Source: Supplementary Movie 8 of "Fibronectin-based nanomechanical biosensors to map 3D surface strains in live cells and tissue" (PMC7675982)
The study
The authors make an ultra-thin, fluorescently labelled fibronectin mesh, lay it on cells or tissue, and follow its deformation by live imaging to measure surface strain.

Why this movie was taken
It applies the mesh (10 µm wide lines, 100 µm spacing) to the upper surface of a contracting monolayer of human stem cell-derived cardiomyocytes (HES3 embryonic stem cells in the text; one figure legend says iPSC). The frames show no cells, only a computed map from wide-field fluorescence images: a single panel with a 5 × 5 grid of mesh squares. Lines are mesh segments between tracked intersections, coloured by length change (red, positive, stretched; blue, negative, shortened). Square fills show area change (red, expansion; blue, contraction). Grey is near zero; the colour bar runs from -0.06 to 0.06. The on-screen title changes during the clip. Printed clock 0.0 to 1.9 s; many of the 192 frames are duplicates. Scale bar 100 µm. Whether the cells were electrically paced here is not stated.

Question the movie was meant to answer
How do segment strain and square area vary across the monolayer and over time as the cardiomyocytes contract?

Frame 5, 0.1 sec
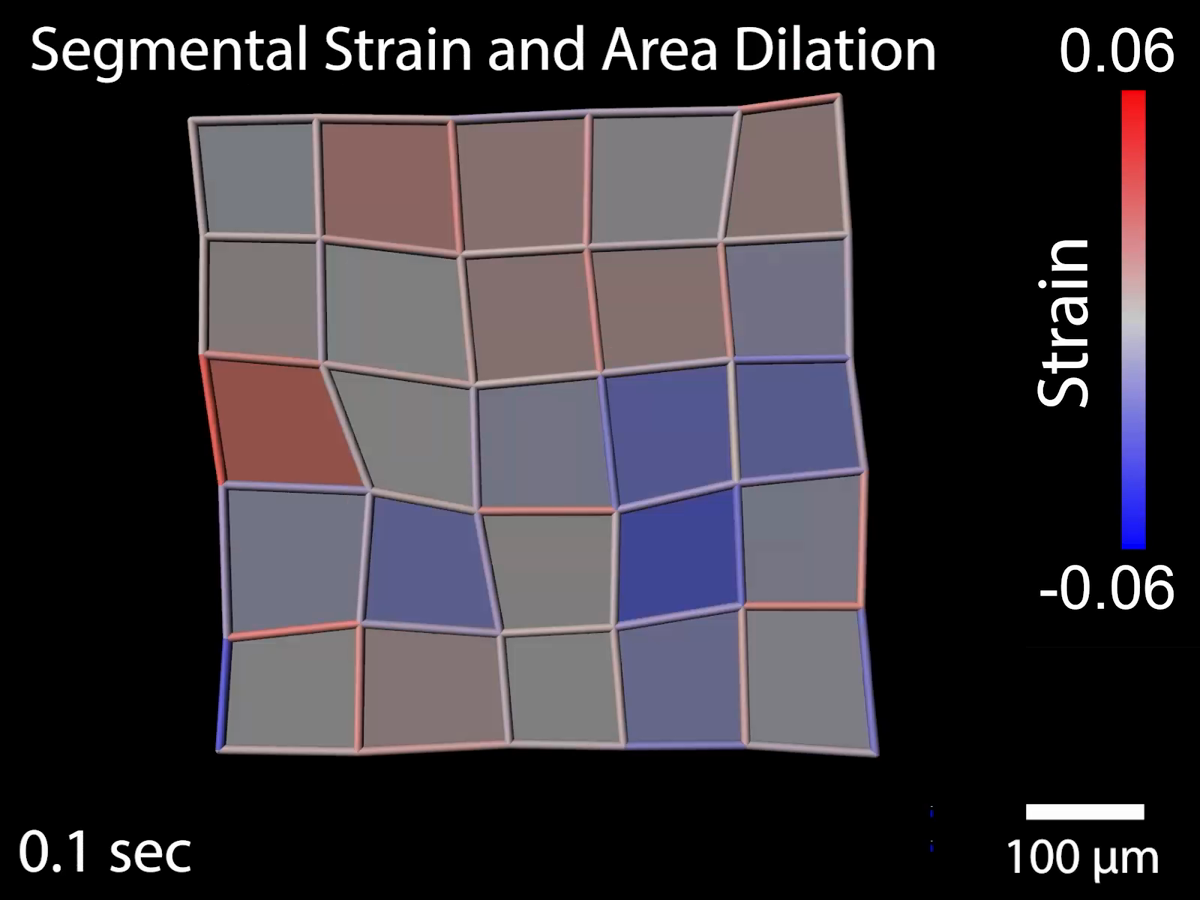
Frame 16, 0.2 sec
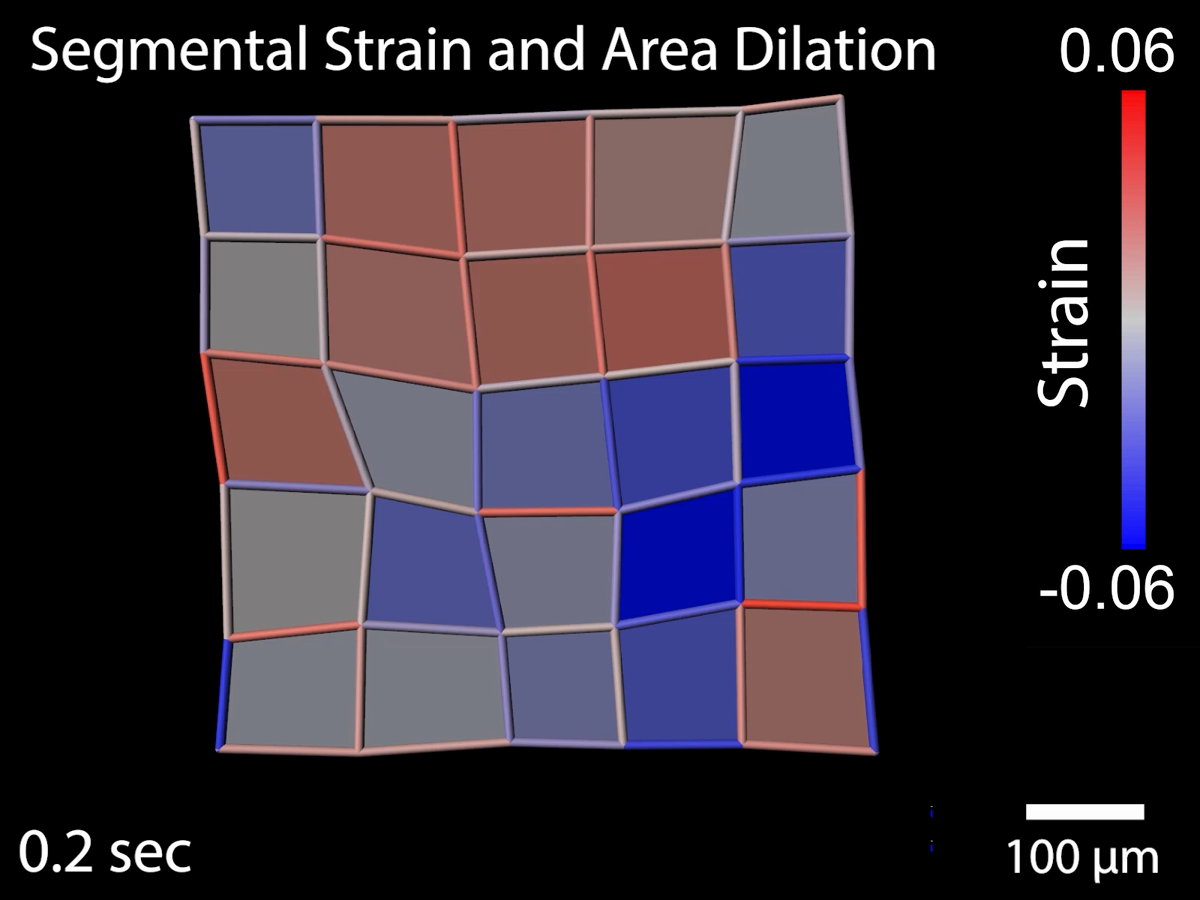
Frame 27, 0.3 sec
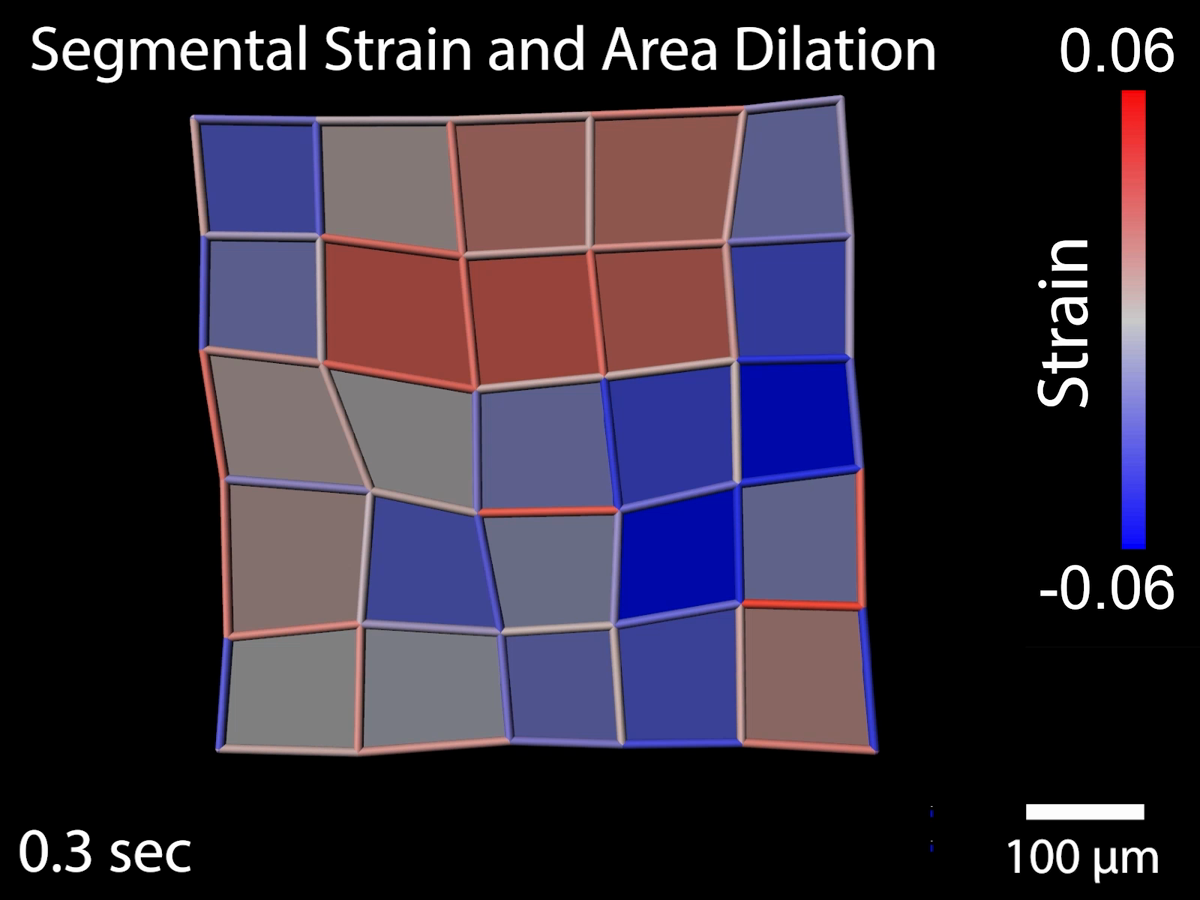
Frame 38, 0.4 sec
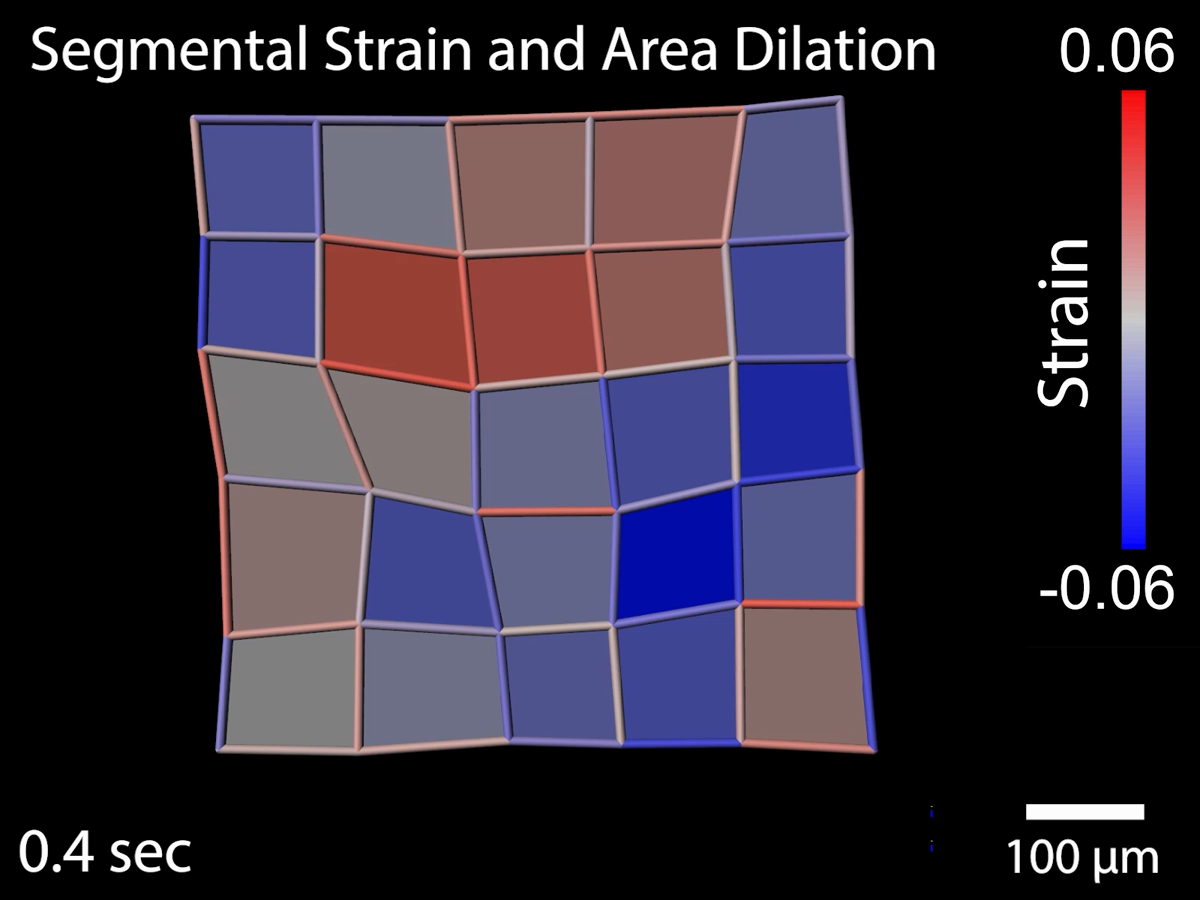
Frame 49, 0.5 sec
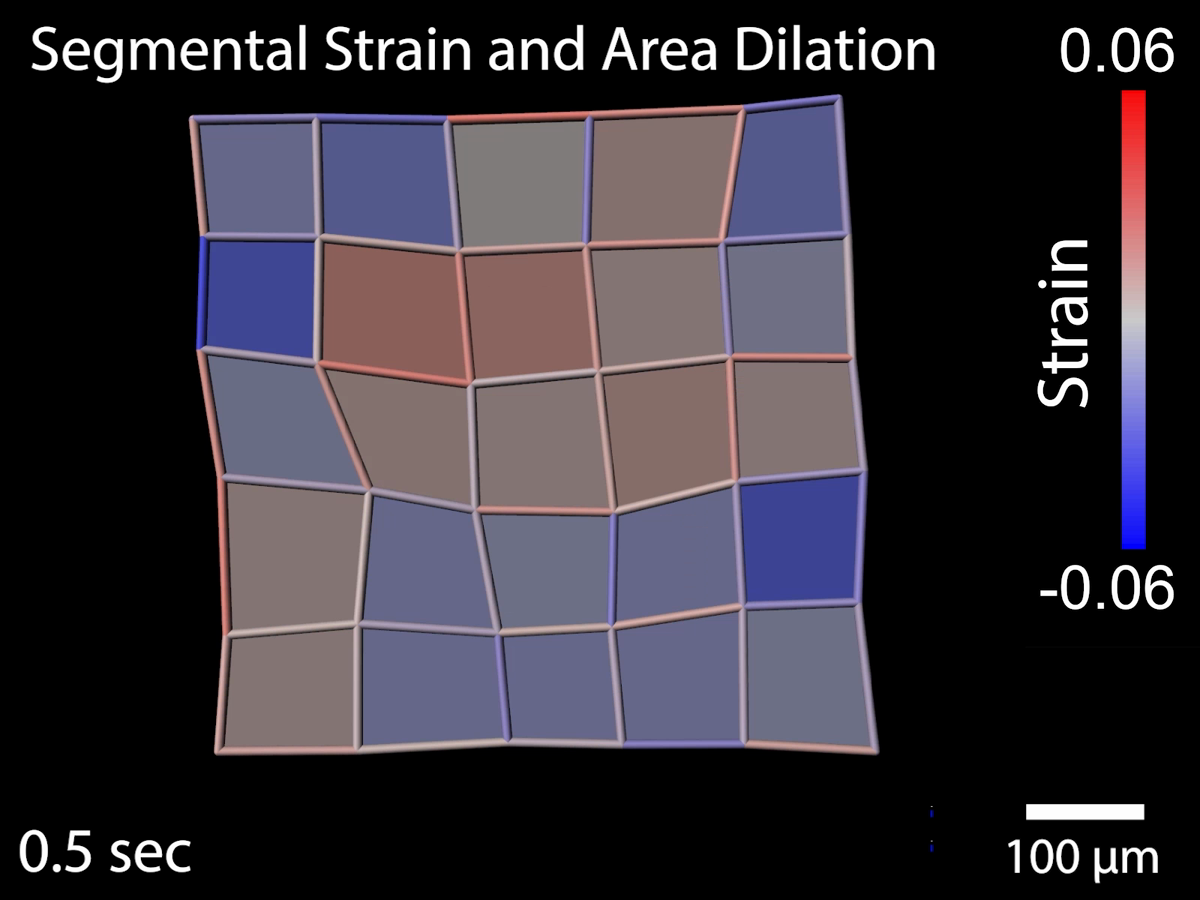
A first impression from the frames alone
Two adjacent squares with nearly the same calcium delay shorten about 0.1 s apart. In all three beats the far corner shrinks abruptly: near zero at 0.8 s to about -3% at 0.9 s, and near zero at 1.5 s to about -3% at 1.6 s. It then relaxes while the late square beside it is still ramping. The late square is stretched at 0.8 and 1.5 s, passes zero later, and is most shrunken (about -3%) at 0.5, 1.2 and 1.8 s. My pooled estimates put half-shrinkage about 0.08 s after the main cluster for the corner and about 0.18 s for the late square, yet calcium rises 0.11-0.12 s late in this area. Electrical delay alone therefore does not give the order. By inference, the late square must first overcome stretch and the load of a corner that is already shortening, or its own force rises slowly, so mechanical activation runs one-sidedly through about 100 µm of tissue. Values are read from colour, and the two squares share a side, so their errors are not independent.

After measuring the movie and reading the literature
Two heart-cell patches start together, peak apart
In one film, in 14 of 14 beats, two adjoining patches of a heart-cell sheet got their calcium signal within 13 ms of each other yet reached greatest shortening 0.1 to 0.2 s apart, most likely because earlier-beating tissue first pulls one of them longer rather than because one patch triggers or holds back the other.

What could not be tested comes first: cause. There is no force measurement or intervention, and no second field with calcium. The claim concerns two squares (and their late patch of four) in one field.

The timing difference is real. Movie 4 is the raw mesh-and-calcium film of the same field. Tracking each intersection separately reproduced the published map for both squares (r = 0.98 and 0.99). In 14 of 14 complete beats the late square reached its midpoint and its minimum after the corner.

The calcium premise holds. Half-rise differed by no more than 13 ms in 14 of 14 beats (pooled 4 ms, 3-7), although both squares rise about 0.11 s after the main cluster. The upper-left patch switches on as a unit.

The proposed sequence from corner to late square is not supported, though a short one is not excluded. The lag shrinks from 174 ms at half-minimum to 84 ms at the midpoint and 17 ms at onset (9-94). At onset, both squares fell in 6 of 7 sampled steps and the corner alone in 1. Moving the shared side changes late-square area by at most 0.55%.

The better account is pre-stretch. The late square was stretched before its own calcium rose in 14 of 14 beats, the corner in 1 of 14. The stretch lies on the bottom edge, whose inner end is drawn about 6 µm towards tissue already contracting. Three of the four late-patch squares are pre-stretched and all three reach their minimum at 0.59 s; the unstretched corner does so at 0.33 s. A common calcium-driven twitch plus a remote pull fits all four (R2 0.96-0.985).

Several results go against a complete explanation. The late square's left edge is still about 70 ms behind at its midpoint. Its trace also fits without a pull if its twitch is slower. The corner needs a pull of opposite sign. Across beats, more stretch did not mean more delay (r = -0.46), although 0.1 s sampling weakens that test. Slower force, helped by a calcium transient about 40 ms longer, may contribute or even dominate.

The source plots these traces in Fig. 4i and Supplementary Fig. 7 but calls all areas synchronous and gives no lags. Stretch before shortening is standard in dyssynchronous hearts. What remains new is a small, well-measured monolayer example.

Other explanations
(1) Slower intrinsic force rise or longer twitch in the late square as the main cause: about 18%. For: fit without pull R2 0.966 at 85 ms (corner 30 ms); left-edge midpoint about 70 ms late; calcium 40 ms longer; pre-stretch does not predict the lag across beats. Against: bottom-edge stretch occurs while its end moves towards early tissue; one 50 ms time constant suffices with the pull.
(2) One-sided sequence, corner loading the late square: about 10%. For: the late square is never first (corner alone in 1 of 7 onset steps); edge-onset lags are positive with upper limits of 71-78 ms, so a short sequence is not excluded; the shared side lengthens 1% early. Against: both fall in 6 of 7 steps; shared-side effect at most +0.55%; a square not bordering the corner follows the same course.
(3) Calcium delay within the patch: about 1%. 14 of 14 beats within 13 ms; subregion medians 162-166 ms.
(4) Height or focus change in this blurred area: about 5%. Sharpness of the six intersections varies by at most about 10% without following the lag, but height is not measured.
(5) Colour or shared-intersection error: about 1%.

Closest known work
Nearest opened: PMC10250274, human hearts with bundle branch block or pacing: the early positive strain peak marks the beginning and the late negative peak the end of contraction of each segment. Same: stretch then shortening in asynchronously activated muscle, and the same onset marker. Different: whole ventricles by echo, no calcium. PMC8875371 (opened): model of early septal shortening, rebound stretch and delayed lateral activation in bundle branch block. PMC5754453 (opened): calcium and motion in iPSC cardiomyocytes, onset delay 163 ± 132 ms; no neighbouring patches. PMC7675982 (source, opened): same traces plotted, called synchronous. PMC9579492 and PMC4042599: abstract openings only. Left as new: only the 100 µm monolayer example with calcium timing, in one field. I found no such report in 7 searches of titles and abstracts, which is a limited search.

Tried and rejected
Harmonic folding rang because beat phases cluster, so its stretch-peak and maximum-rate intervals were dropped. Corner 'time of peak' and 'drop in 60 ms' in a check are meaningless, as the corner has no stretch peak. The superposition fit alone does not decide, since the late trace fits without a pull. Beat-by-beat stretch against lag: r = -0.46, against expectation. Bottom-edge stretch averaged over 1% in 11 of 14 beats, lower in the other 3 (0.68-0.96%). Movies 6 and 7 could not test the claim. First script ran out of memory.

